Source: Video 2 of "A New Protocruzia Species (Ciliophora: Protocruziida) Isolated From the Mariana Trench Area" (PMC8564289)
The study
The authors isolate a small marine ciliate, Protocruzia marianaensis, from deep-sea sediment (about 3,100 m, around 4 °C), grow it in the laboratory at room temperature and atmospheric pressure, describe its form and phylogenetic position, and test how it responds to the pressure of its home depth.

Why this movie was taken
It belongs to the pressure test. Cultures were kept 2 days at 4 °C in the dark; single individuals in small tubes with bacterial medium were then taken up to 320 bar in steps of 50 bar about every 7 min. Pressure was released directly after 12 h and samples were examined under a Leica inverted microscope. This movie shows cells after the treatment; a companion movie shows cells at atmospheric pressure. Single panel, transmitted light, no fluorescent marker or stain indicated. Living cells are drop-shaped in side view, about 25–32 × 14–17 µm. No clock or scale bar is visible in the supplied frames; the frame interval and the time since pressure release are not stated.

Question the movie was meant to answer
What is the state and behaviour of the cells after the high-pressure treatment, compared with cells kept at atmospheric pressure?

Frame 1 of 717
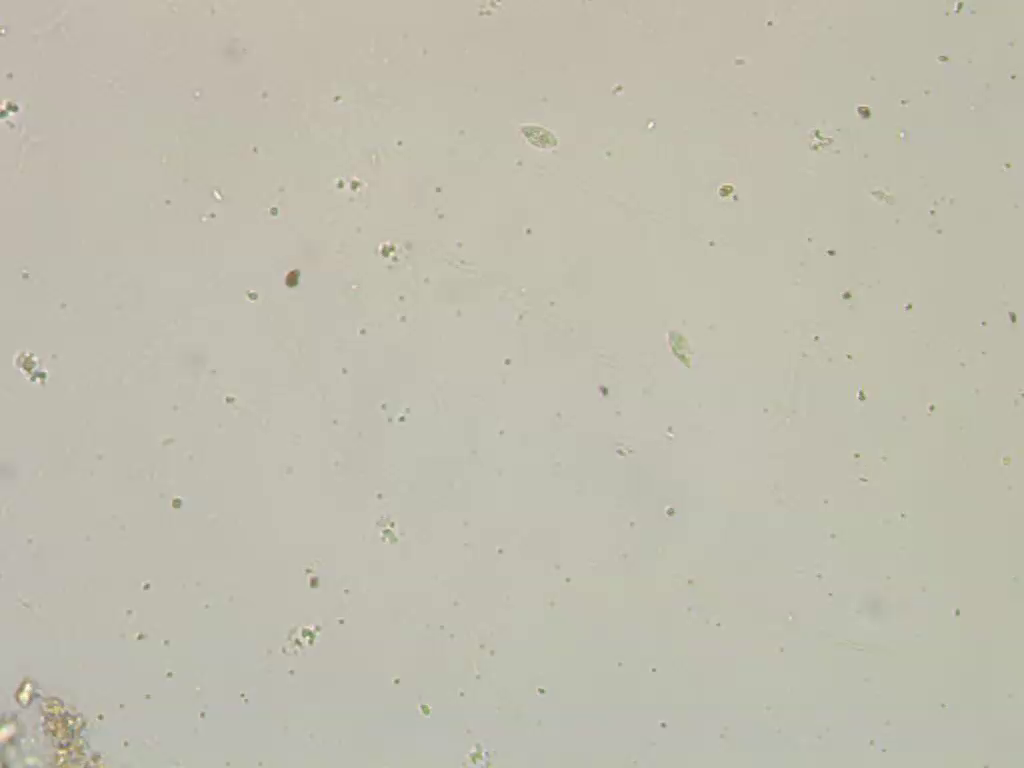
Two *Protocruzia* cells lie well apart among bacterial clumps and detritus, and both have come through 12 h at 320 bar and the direct release of pressure with their bodies intact. Each is a closed, elongate, tapered cell with granular cytoplasm, close to the drop shape of living individuals; neither has rounded up, blistered or spilled its contents. The granules are probably food vacuoles and reserves, seen by refraction since nothing is stained. A pale, blurred, elongate body in the large clump at the field margin could be another cell, but one view cannot tell.

A ciliate like this swims and crawls with rows of cilia driven by dynein sliding along microtubules, while membranelles beside the mouth gather bacteria for packaging into food vacuoles. The scattered particles may include such prey, though this magnification does not identify them.

Pressure near that of the home depth tests this machinery because it favours states of smaller volume: in other organisms, high pressure can disrupt actin organisation and microtubule assembly (PMC5968573). In the alga *Chlamydomonas*, the number and speed of swimming cells fall as pressure rises, and all stop at about 1,000 bar (PMC7005269). Here, cells are seen after release, so the movie tests survival and recovery rather than performance under pressure.

An intact shape suggests survival but does not prove it. Cilia are not resolved, so displacement and turning in later frames must show whether they still beat.

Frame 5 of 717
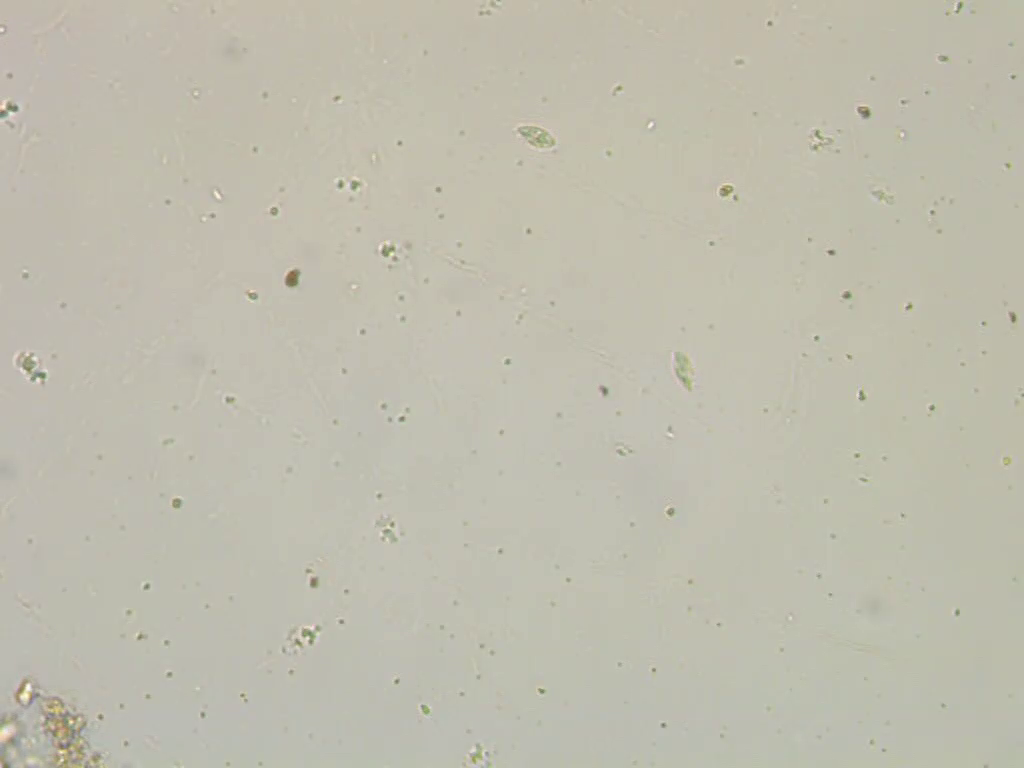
At least one cell has working cilia after decompression: the cell nearer the middle of the field glides about half a body length, roughly along its long axis, and its outline turns slightly. The surrounding particles hold their places, so neither bulk flow nor stage drift carried it, and passive settling would hardly give such a directed sideways glide. Propulsion implies that enough axonemes are intact and that their dyneins have ATP, with the beats coordinated along the ciliary rows. The cilia themselves remain unresolved.

The other cell creeps only slightly toward one tapered end, a shift of under a tenth of its length. It may be crawling or browsing on the substrate, or recovering more slowly; this brief stretch cannot separate these. Both keep their shape. Motility has therefore survived or been regained since pressure release, but with no stated frame interval its speed cannot be compared with that of unpressurised cells.

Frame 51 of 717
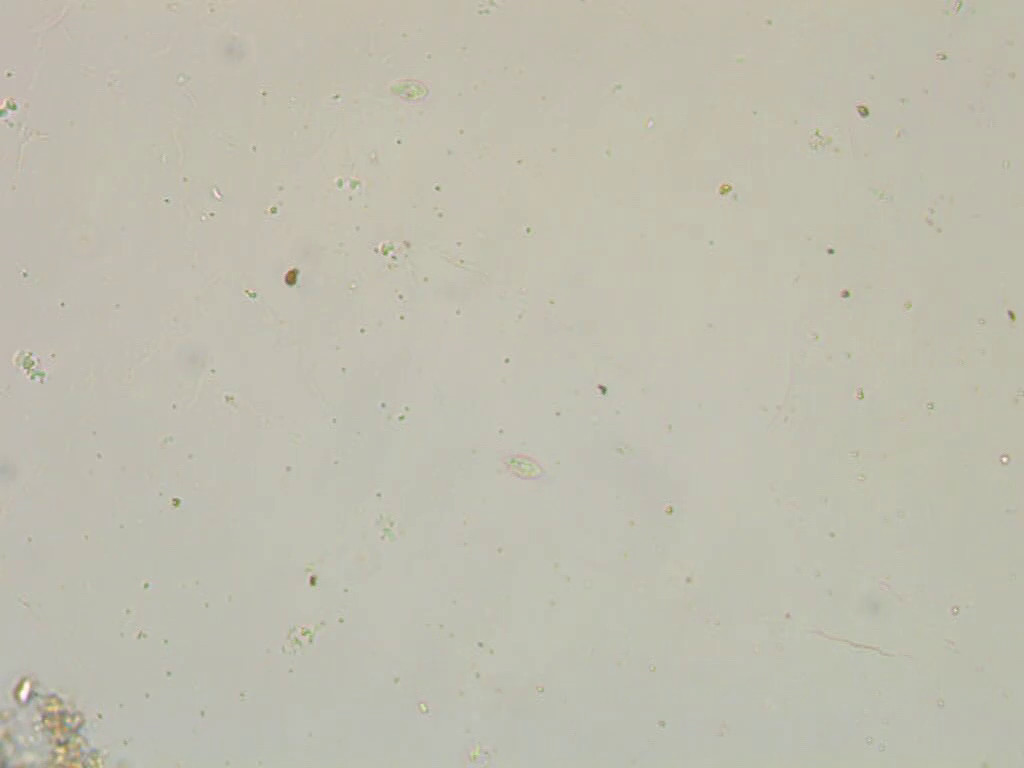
Both *Protocruzia* cells now travel steadily under their own power, so working locomotion after decompression is not limited to one individual. The central cell covers about six body lengths in a smooth arc, turning through more than 90° and slowing toward the end. Its long axis swings with its path, as expected if it steers by uneven ciliary beating between its two sides, though the cilia are unresolved. The other cell moves about three body lengths on a nearly straight course; the slight creep noted earlier was just too short a sample, and slow recovery is now less likely.

A third body is also on the move: the pale, blurred, elongate one in the large clump slides out toward the field edge, while the grains around it stay put and before focus shifts. It is probably another motile cell, lying above or below the focal plane, since both free cells are in open view.

Neither free cell visibly backs up or spins. In other ciliates, calcium entry reverses the beat during avoidance, so these cells are probably in ordinary forward motion. They blur together with the settled particles when focus shifts, which suggests they glide close to the substrate, perhaps browsing for bacteria; their final paleness is that focus change, not lysis.

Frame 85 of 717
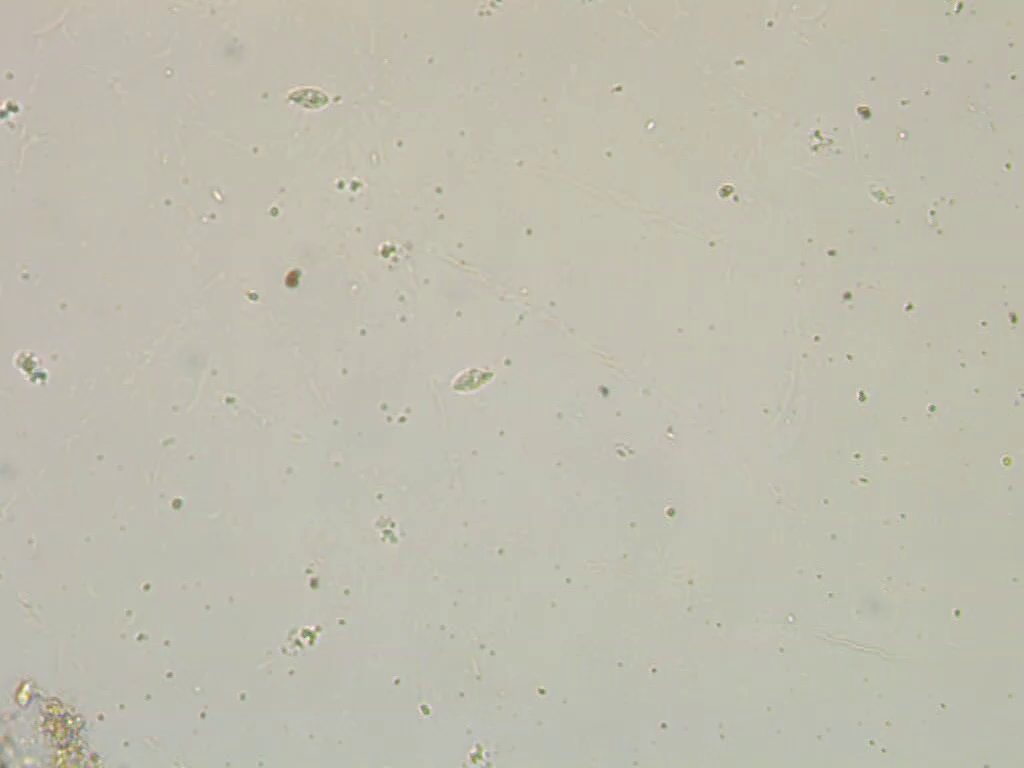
The central *Protocruzia* cell can still make an abrupt reorientation after decompression: it glides about two and a half body lengths along a curve, stops, slips back by about a tenth of a body length, and pivots. Its long axis swings through roughly another 90° while its body stays almost in place, always in the same rotational sense. The narrow end keeps pointing forward as the whole cell slips back, so the cilia probably reversed for a moment. This resembles a weak avoidance reaction. In *Paramecium*, that reaction is driven by calcium entry and graded, from a gentle swing with no backing to a long retreat (PMC8208649). No grain visibly touches the cell beforehand, so the trigger is unknown; stronger beating on one side or a grip on the substrate by some cilia may add to the turn.

The other cell keeps a steady, nearly straight course for about two and a half body lengths. It passes across a small particle that stays where it was, so it apparently did not ingest it; feeding remains unshown.

With focus restored, both cells again show sharp margins and dense granules, which supports the earlier reading that their paleness was not lysis.

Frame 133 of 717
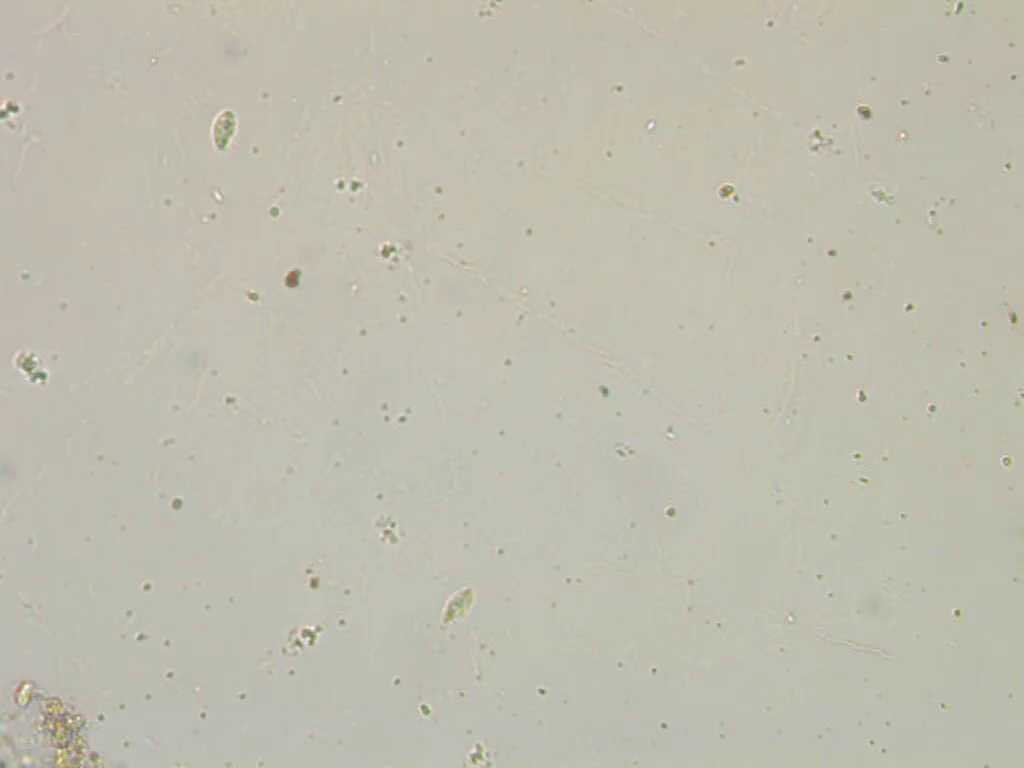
Both *Protocruzia* cells can steer as well as propel themselves after decompression, and they control their courses independently. The central cell leaves its near-pivot without backing up and travels about six body lengths in a wide arc. Its long axis follows the path through well over 90°, and the last part is clearly the fastest, so the earlier slowing was a passing phase rather than exhaustion.

The other cell, so far nearly straight, now turns through nearly 90° while still advancing, over about two and a half body lengths. The two cells curve in opposite rotational senses among stationary particles, which argues against a shared flow. Each probably shifts its own left–right balance of ciliary beating, perhaps helped by contact with the substrate.

Partway through, the central cell briefly pales and then regains contrast; it probably rose slightly or rolled. Both bodies stay intact. Feeding is still not shown.

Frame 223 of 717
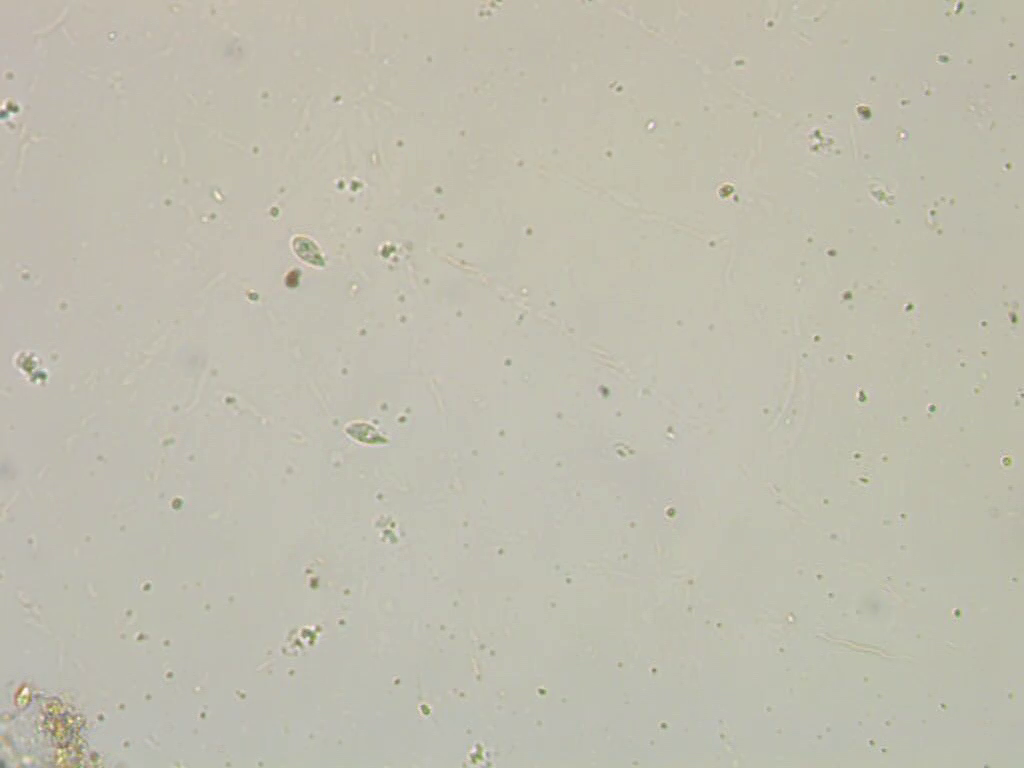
The two *Protocruzia* cells are probably browsing: each adjusts its speed and course independently. The faster, central cell covers about twelve body lengths in an open loop, turning well over 180° in one rotational sense. It crosses the edge of a bacteria-like clump, slows to less than half its speed just beyond, then fully recovers it. A steady bias in ciliary beating could produce the loop. The slowing may be contact with the clump, as when other ciliates linger at surfaces to feed, but it could be coincidence, and the clump stays in place.

The other cell covers only about four body lengths. It reaches a small particle and leaves it behind, then almost halts beside a larger dark one before edging past. No ingestion is visible, so feeding remains unproven.

In both cells the narrow end, probably the anterior, keeps leading, with no backing up seen. Sustained movement and intact bodies fit continued cell control and energy supply after decompression.

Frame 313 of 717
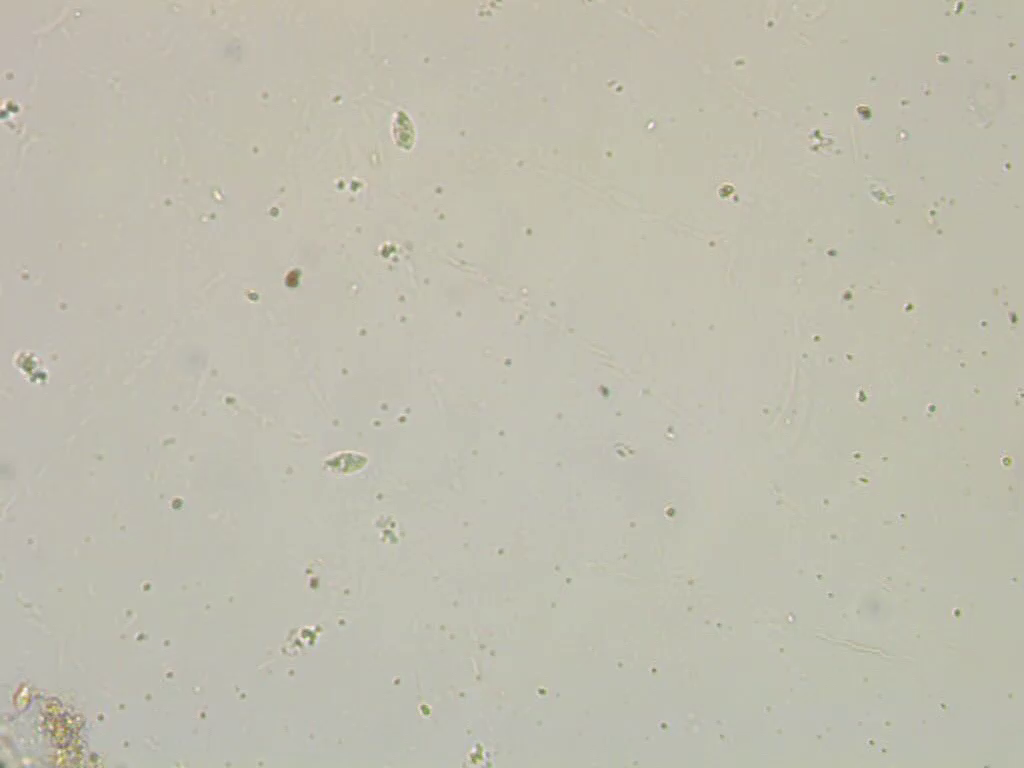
The two *Protocruzia* cells now behave differently: one explores the margin of a clump while the other circles. The slower cell leaves the dark particle and moves least in the stretch just before its narrow end meets a granular, bacteria-like clump. It then rounds the clump's edge, turning through well over 90°, and departs at two to three times its approach speed. This repeated slowing at particles strengthens the browsing reading; contact probably damps or redirects some ciliary beating, as in other surface-feeding ciliates. The clump stays put with no visible loss, so feeding remains unproven.

The central cell makes more than a full turn around a circle about two to three body lengths across, in the opposite rotational sense. It keeps moving, narrow end first, and passes small particles that remain. A stronger left–right bias in beating probably tightened its path. This could be local search or a swimming asymmetry; only the atmospheric-pressure cells could show whether such circling is normal.

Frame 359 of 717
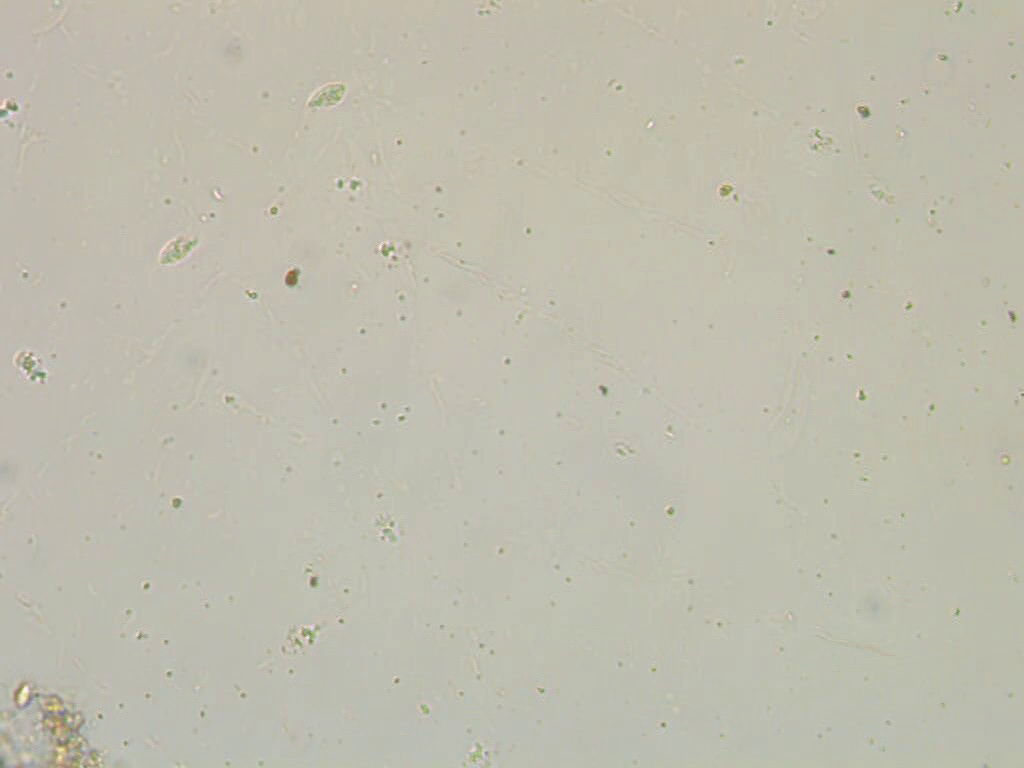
The faster *Protocruzia* cell again breaks a directed glide with an abrupt reorientation, and this time it clearly backs up first. It covers about seven body lengths, speeding up along a broad arc, then brakes within a few frames. It slips back by about a fifth of a body length with the narrow end still pointing forward, while its long axis swings roughly 40° further in the same rotational sense. Both ends of the cell retreat while nearby grains stay put, so this is true reversal, not just a pivot. It probably reflects brief ciliary reversal, as in the calcium-driven avoidance reaction of *Paramecium*, where backing precedes the turn (PMC8208649). If so, the membrane excitability and the switch of beat direction both work after decompression, though calcium is not reported here.

No visible particle touches the cell as it brakes, so contact with clumps cannot be the only trigger. The change may be spontaneous, or a response to cues too small to resolve.

The slower cell covers about two and a half body lengths, curving well over 90° in the opposite sense, with its narrow end leading and no backing up. The intact outlines of both cells pale at the end along with the debris, again a focus change rather than lysis.

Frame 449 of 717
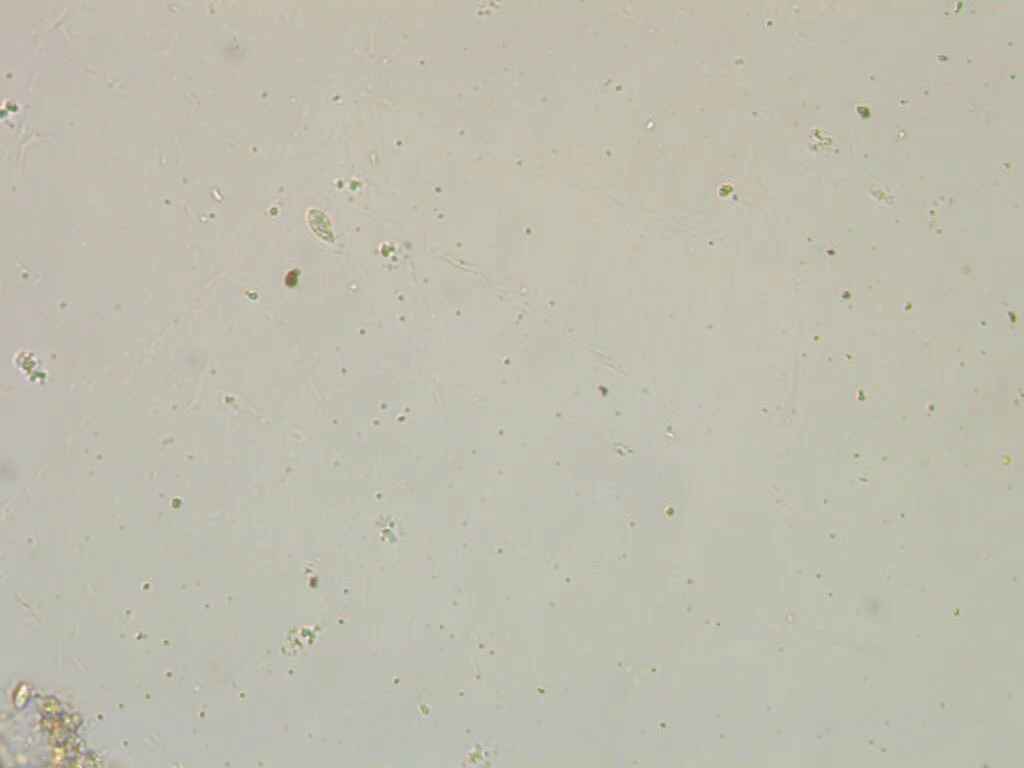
The faster *Protocruzia* cell turns its stop and back-step into a new run, so the slowing was reorientation rather than failing motility. It first advances about one body length while its long axis swings through nearly 70°. It then accelerates more than fourfold, still curving in the same rotational sense, and covers roughly ten body lengths, ending nearly opposite to its heading at the start of the interval. It then swims out of view across the field margin, narrow end first and intact, well clear of the large clump. Stopping, reversing briefly, turning and running again is the sequence by which other ciliates leave one patch and sample another; a strong imbalance in ciliary beating that relaxes to a weaker one would shape the turn.

The slower cell bends through about 90° in the opposite sense over some three and a half body lengths. It passes a small particle without removing it and ends with its narrow end toward a bacteria-like clump. Its approach fits browsing, but feeding is still not shown.

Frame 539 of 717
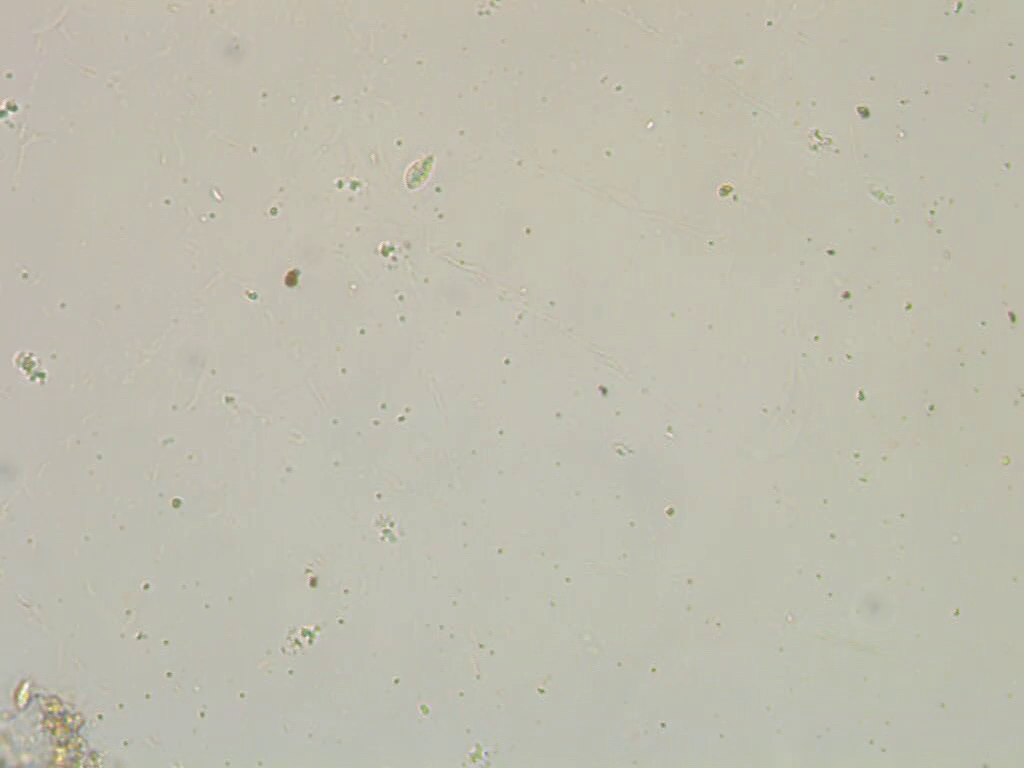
The remaining *Protocruzia* cell investigates a clump without lingering, which strengthens the link between contact and slowing. It covers nearly five body lengths, curves into the bacteria-like clump, narrow end first, and overlaps it. Its speed there falls to about half, then nearly recovers as it leaves. Drag or cilia briefly gripping the clump could explain this, as could a contact response that damps beating. The clump stays in place and keeps its bulk, so if the cell took any bacteria, they were too few to see.

The cell's long axis swings through roughly 150° across the encounter, then bends about 30° back the other way as it slows again, with no clump in contact. Its turning bias is therefore adjustable rather than a fixed injury to one side, and contact is not the only cause of slowing. It never visibly backs up, and its body stays tapered and intact.

The faster cell does not visibly return.

